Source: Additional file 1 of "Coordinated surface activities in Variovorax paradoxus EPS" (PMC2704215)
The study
The authors grow this bacterium on soft agarose plates and in biofilm cultures, and test how nutrients, mineral base, humidity and the dye Congo Red affect its behaviour on surfaces.

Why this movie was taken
To watch a colony on a swarming plate directly over time. The plate is freshwater (FW) minimal medium solidified with 0.5% agarose, with succinate as carbon source and ammonium chloride as nitrogen source. The strain is V. paradoxus EPS, apparently wild type; no Congo Red or other treatment is mentioned. Single panel, greyscale transmitted light on an upright microscope with a cooled CCD camera (probably phase contrast; not stated for this movie). There is no stain or fluorescent marker, so grey levels do not report a specific molecule. Filming began 18 h after inoculation and covers about 2 h, 3 min between frames, 40 frames. No clock or scale bar is printed, and magnification is not stated.

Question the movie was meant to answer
What happens at and around the edge of the colony over about two hours, and how do the visible regions and borders change?

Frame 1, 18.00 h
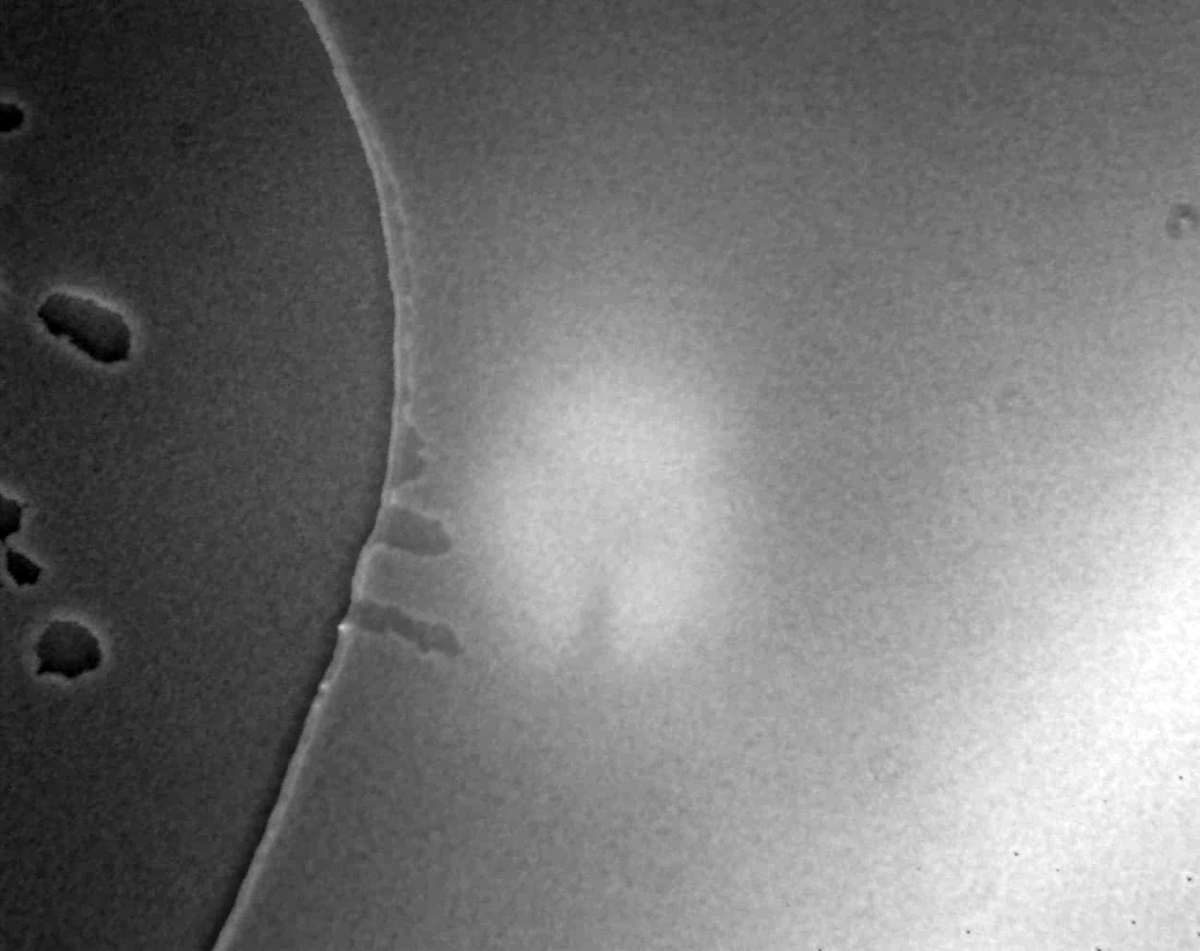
The system is a population of *Variovorax paradoxus* EPS, a motile soil bacterium, spreading over soft, moist agarose with succinate for carbon and energy and ammonium for nitrogen. In swarming bacteria generally, flagellated cells move in dense rafts within a thin liquid film. Secreted wetting agents lower surface tension, and osmolytes can draw water from the gel. Because cells are confined by that film, a colony edge can be held by capillarity until local wetting, cell density and propulsion let groups break through. The movie tests whether this margin advances as one front, as separate outgrowths, or not at all.

At 18 h, the territory on the colony side ends in a smooth, continuous rim, as expected of a liquid film or dense layer pinned at its edge. Two tongues and a smaller wedge already project onto the agarose beyond it. Their ragged outlines suggest packed cell groups, so breakout is probably local. Behind the rim lie isolated, irregular patches with bright halos, either thicker cell clusters or gaps in the layer; without a stain, one frame cannot decide, nor show whether cells fill the whole territory. Movement cannot be judged yet, and the broad brightness gradients are probably uneven illumination rather than cell density.

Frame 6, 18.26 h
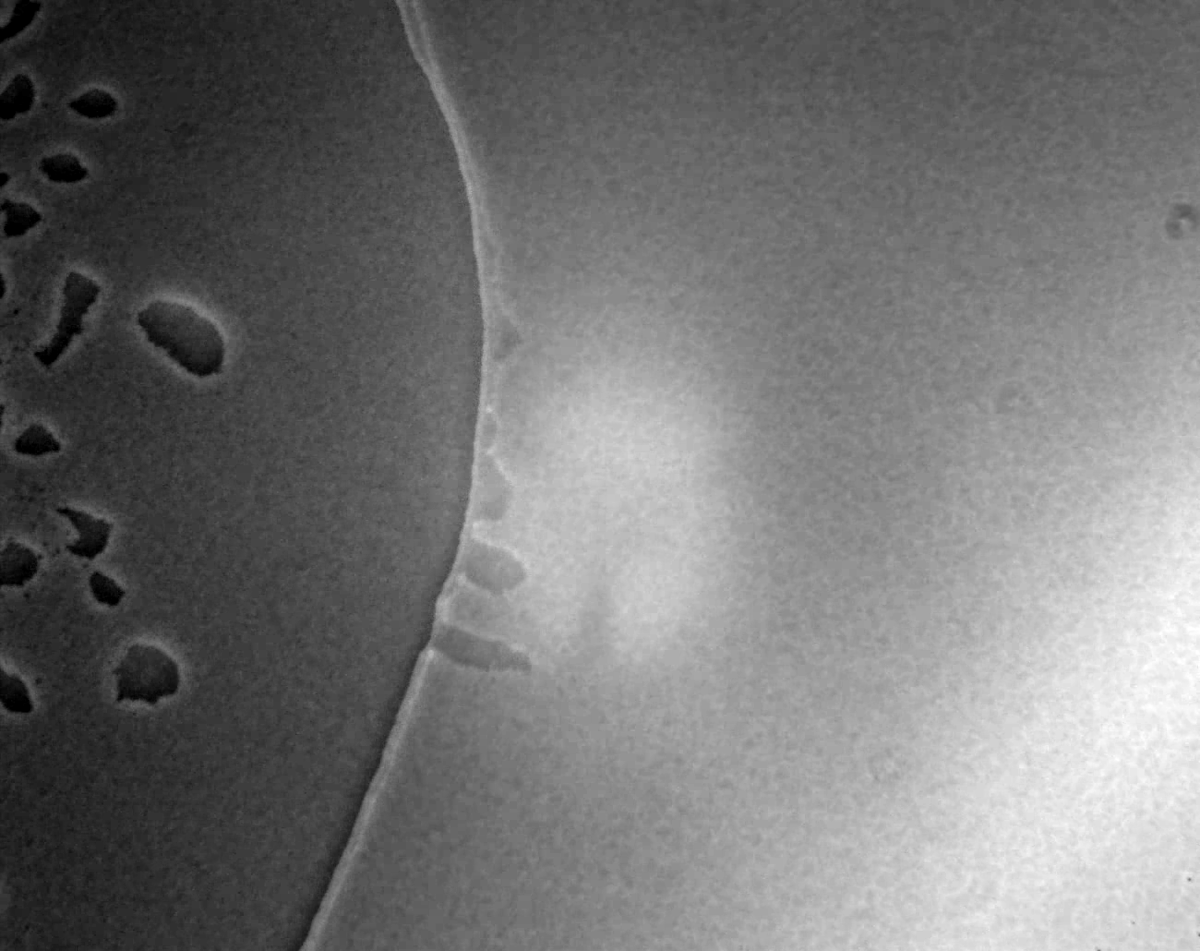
The colony's front layer is advancing outward as one coherent sheet. The rim moves forward at a steady rate along its visible length, keeping its smooth curve, and the patches behind it travel at almost the same pace, with nearly unchanged outlines. That fits cells and fluid pushed or drawn outward together behind a wetting front better than rafts swimming independently. More patches enter from the colony side, so the layer becomes more heterogeneous toward the interior, though their identity as cell clusters or gaps remains unresolved. Small dark specks on the bare gel ahead stay in place as they fade, so the shared motion is real spreading rather than plate drift.

The rim also changes locally: the tongues change shape, the longest shortens as the rim gains on its tip, and new small wedges appear farther along the margin. This weakens my earlier idea of local breakout by packed cell groups; the tongues may instead be thin patches of wetted surface, probably being overtaken by the main front.

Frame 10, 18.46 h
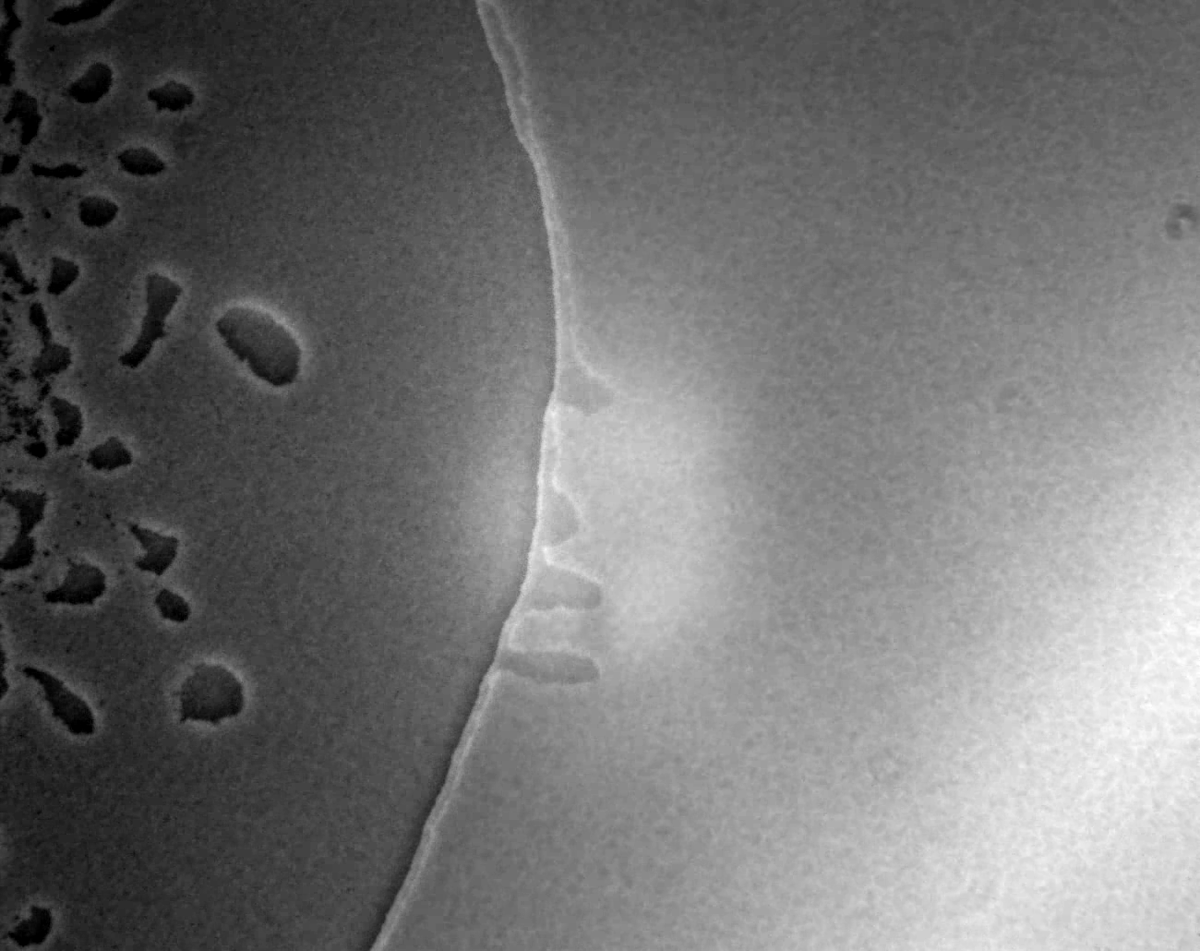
The colony's front layer is expanding radially, and the leading fluid carries its contents along. The patches fan apart, those at opposite ends of the field moving away from each other as they advance, as contents of a spreading sheet should. They keep their shapes and their distance behind the rim, so flow probably transports them more than independent swimming does.

Deeper in the colony, crowded patches now come into view among many fine dark specks. The similar darkness of specks and patches favours cells and compact cell clusters over holes, with a thin, cell-poor zone of fluid or wetting agent probably leading them. Individual cells are not clearly resolved, so this remains tentative.

My earlier idea that the main front was overtaking the tongues now looks wrong: the longest holds its length, while its neighbour and the farther wedge grow. Local wetting, perhaps helped by secreted surfactant, probably keeps these tips ahead as the whole margin advances.

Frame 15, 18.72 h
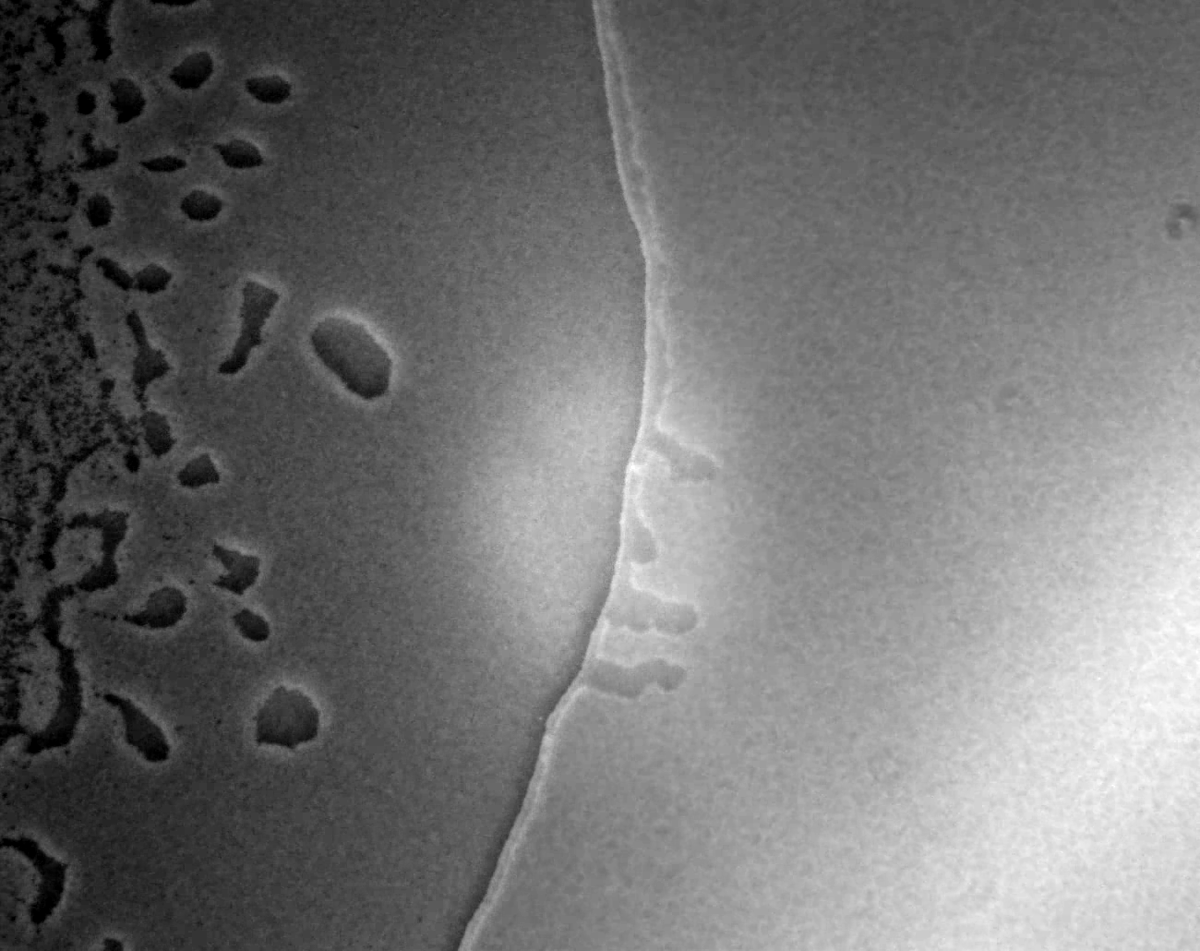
The colony keeps expanding at a steady pace, and a far more populated zone now follows the front. Fine dark specks densely cover the ground deeper in the colony, bordered by ribbon- and crescent-shaped clusters. This strengthens the view that specks and patches are cells and packed cell groups, spaced behind a sparsely occupied or cell-free film. The isolated clusters still fan apart with little change in shape or size, fitting transport by spreading fluid. Fresh cell supply, growth and osmotically drawn water could all drive it from behind, but the frames cannot separate them.

The tongues behave differently. Their tips advance about as fast as the margin, the uppermost wedge stretches into a slanting finger, and the outlines become lobed. While the clusters behind spread apart, the tongues draw closer together along the margin, so that same flow does not simply carry them. Their shapes are probably set locally by wetting and surface tension at the contact line, where a new kink has also formed.

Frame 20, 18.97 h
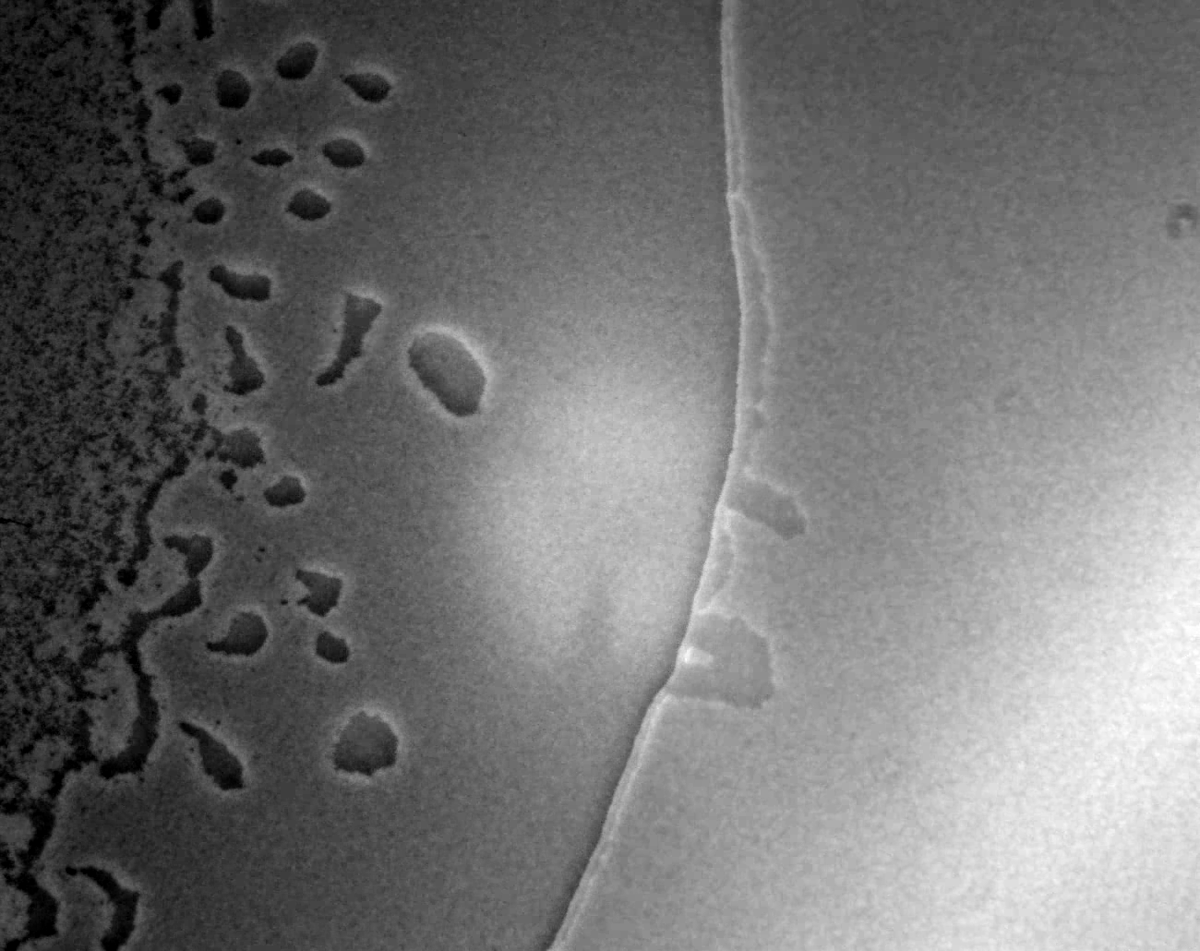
The front film is still being driven outward at a nearly constant pace, and at its edge surface tension is now joining the tongues. The two lower tongues broaden sideways, bridge and fuse into one wide lobe, leaving a small bright pocket at its base, probably unwetted gel. The upper finger thickens into a blunt block, and the small wedge between them is overtaken by the rim. Coalescence without any crowd of cells arriving is what thin liquid films would do, so it strengthens the wetting explanation. The margin also advances faster where it had lagged above the bulge, evening out the front.

Behind it, the densely speckled zone moves in as a broad, ribbon-edged band, so cells probably follow the fluid closely. The clusters ahead still travel with the flow, but two neighbours join and some tails shorten. That suggests cohesion or surface tension, though merging and rounding would also fit gaps in a layer, so their identity stays tentative.

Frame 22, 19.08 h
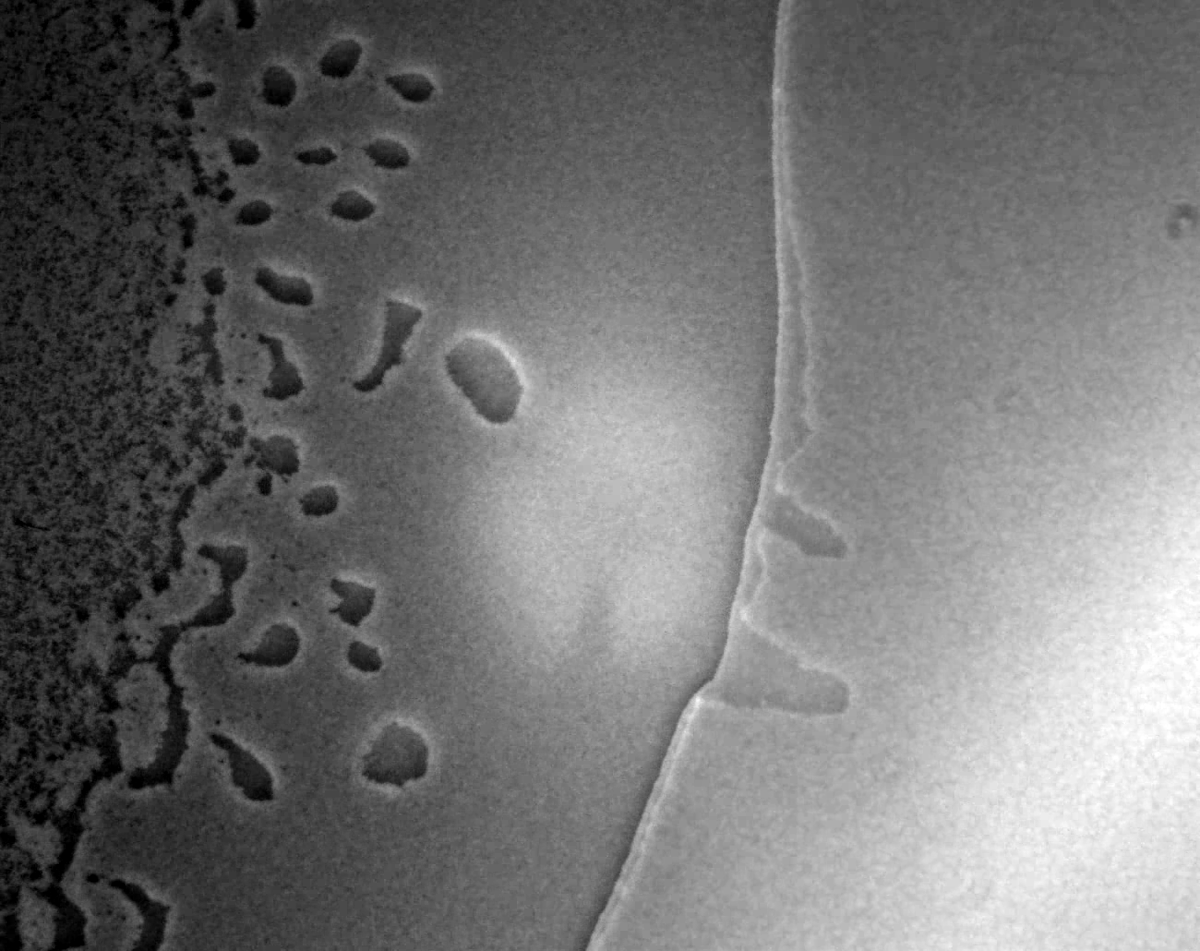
The colony's front film is now spreading fastest at preferred points of its contact line. The fused lobe engulfs the bright pocket at its base, then sharpens into a finger whose tip gains about twice as much ground as the rim beside it. The neighbouring tongue narrows while only keeping pace. Few or no cell clusters approach the growing tip, so low local resistance to wetting, perhaps eased by secreted surfactant, is the likelier cause than cell propulsion. Fusion was thus no lasting smoothing of the edge: wetting fills gaps but also starts new fingers. Farther along, small wedges merge into one fringe as the rim closes on its far end.

Behind the film, the two sides of the colony differ. On the finger's side, speckled zone, clusters and rim move outward at nearly one speed. On the fringe side, the deepest visible specks move about a quarter faster than the clusters ahead, so the populated region is pressing up behind its outliers there. The bridge between the two joined clusters thickens, which favours cohesion, though their identity is still inferred.

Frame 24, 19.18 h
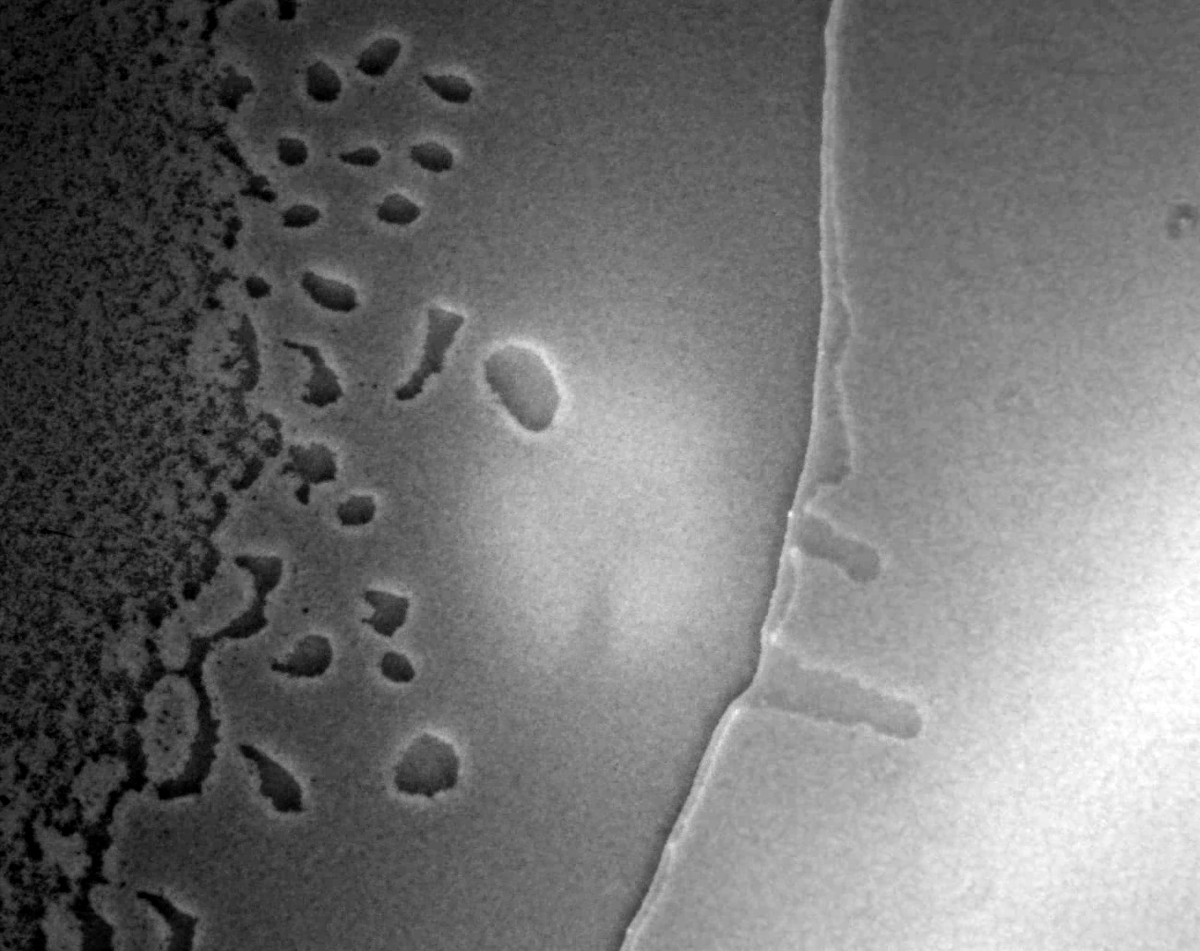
The colony's front film keeps wetting new agarose, fastest at one preferred finger. Its tip again gains about twice as much ground as the rim at its base, at a steady pace, while the base narrows until the broad lobe is a slender, nearly parallel-sided finger. A lead that feeds itself suggests a contact-line instability: a tip reaching fresh, easily wetted gel probably keeps going while its flanks stay pinned. No cell clusters enter it, so crowd propulsion remains unlikely. The neighbouring tongue only keeps pace, while the main rim absorbs the upper end of the fringe and its lower end thickens into a blunt wedge.

Behind the rim, the scattered clusters move outward with little change in form. Below the finger, rim, clusters and speckled zone share one pace. On the fringe side everything moves faster, but not equally: the deeper specks and the rim both outpace the clusters between them. Film and cells thus look like one coupled layer below the finger only. Elsewhere supply is probably stronger and the clusters drag, though growth, osmotic water and swimming remain possible drivers.

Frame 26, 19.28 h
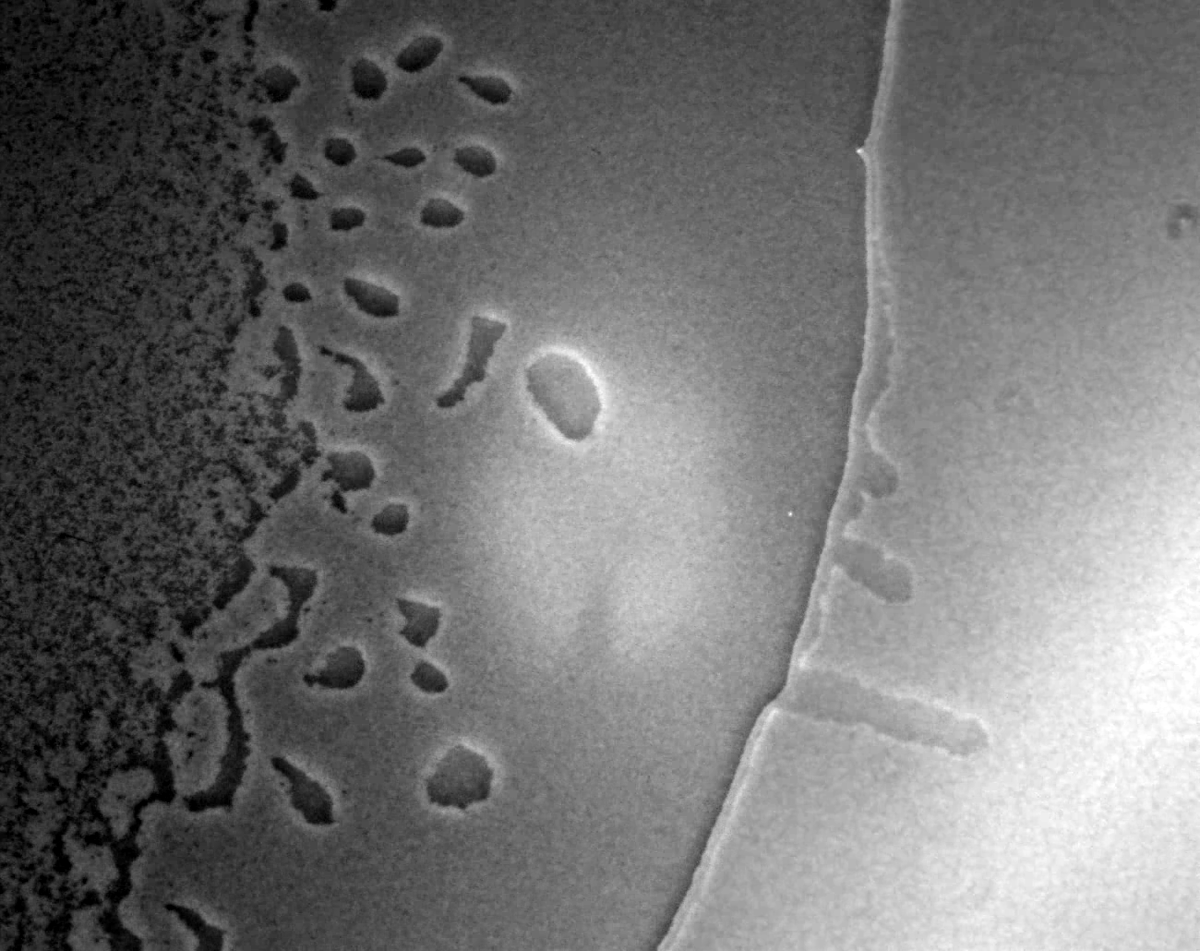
The colony's film now pulls ahead at a second site. Beyond the upper end of the fringe, the rim gains about a quarter more ground than the clusters behind it, and nearly half as much again as the leading one, reaching about four-fifths of the long finger's pace. A sharp kink forms in this faster rim at a bright speck, probably a particle that briefly pins it. The deeper specks on this side also outpace the clusters and nearly match the rim, so the clusters are the slow element between them, probably through drag.

The finger keeps lengthening at nearly twice its base's pace, with no cell clusters inside. Its neighbour shortens slightly as the rim gains on it. Between them and the fringe, a wedge narrows at its neck into a rounded lobe, as surface tension would produce.

Deeper in, a strand bordering the speckled zone breaks, leaving a compact cluster detached ahead of it, and another ragged one rounds up. Isolated clusters may therefore originate by pinching off from the dense cell border and then riding the outward flow, which would strengthen their identity as cohesive cell groups.

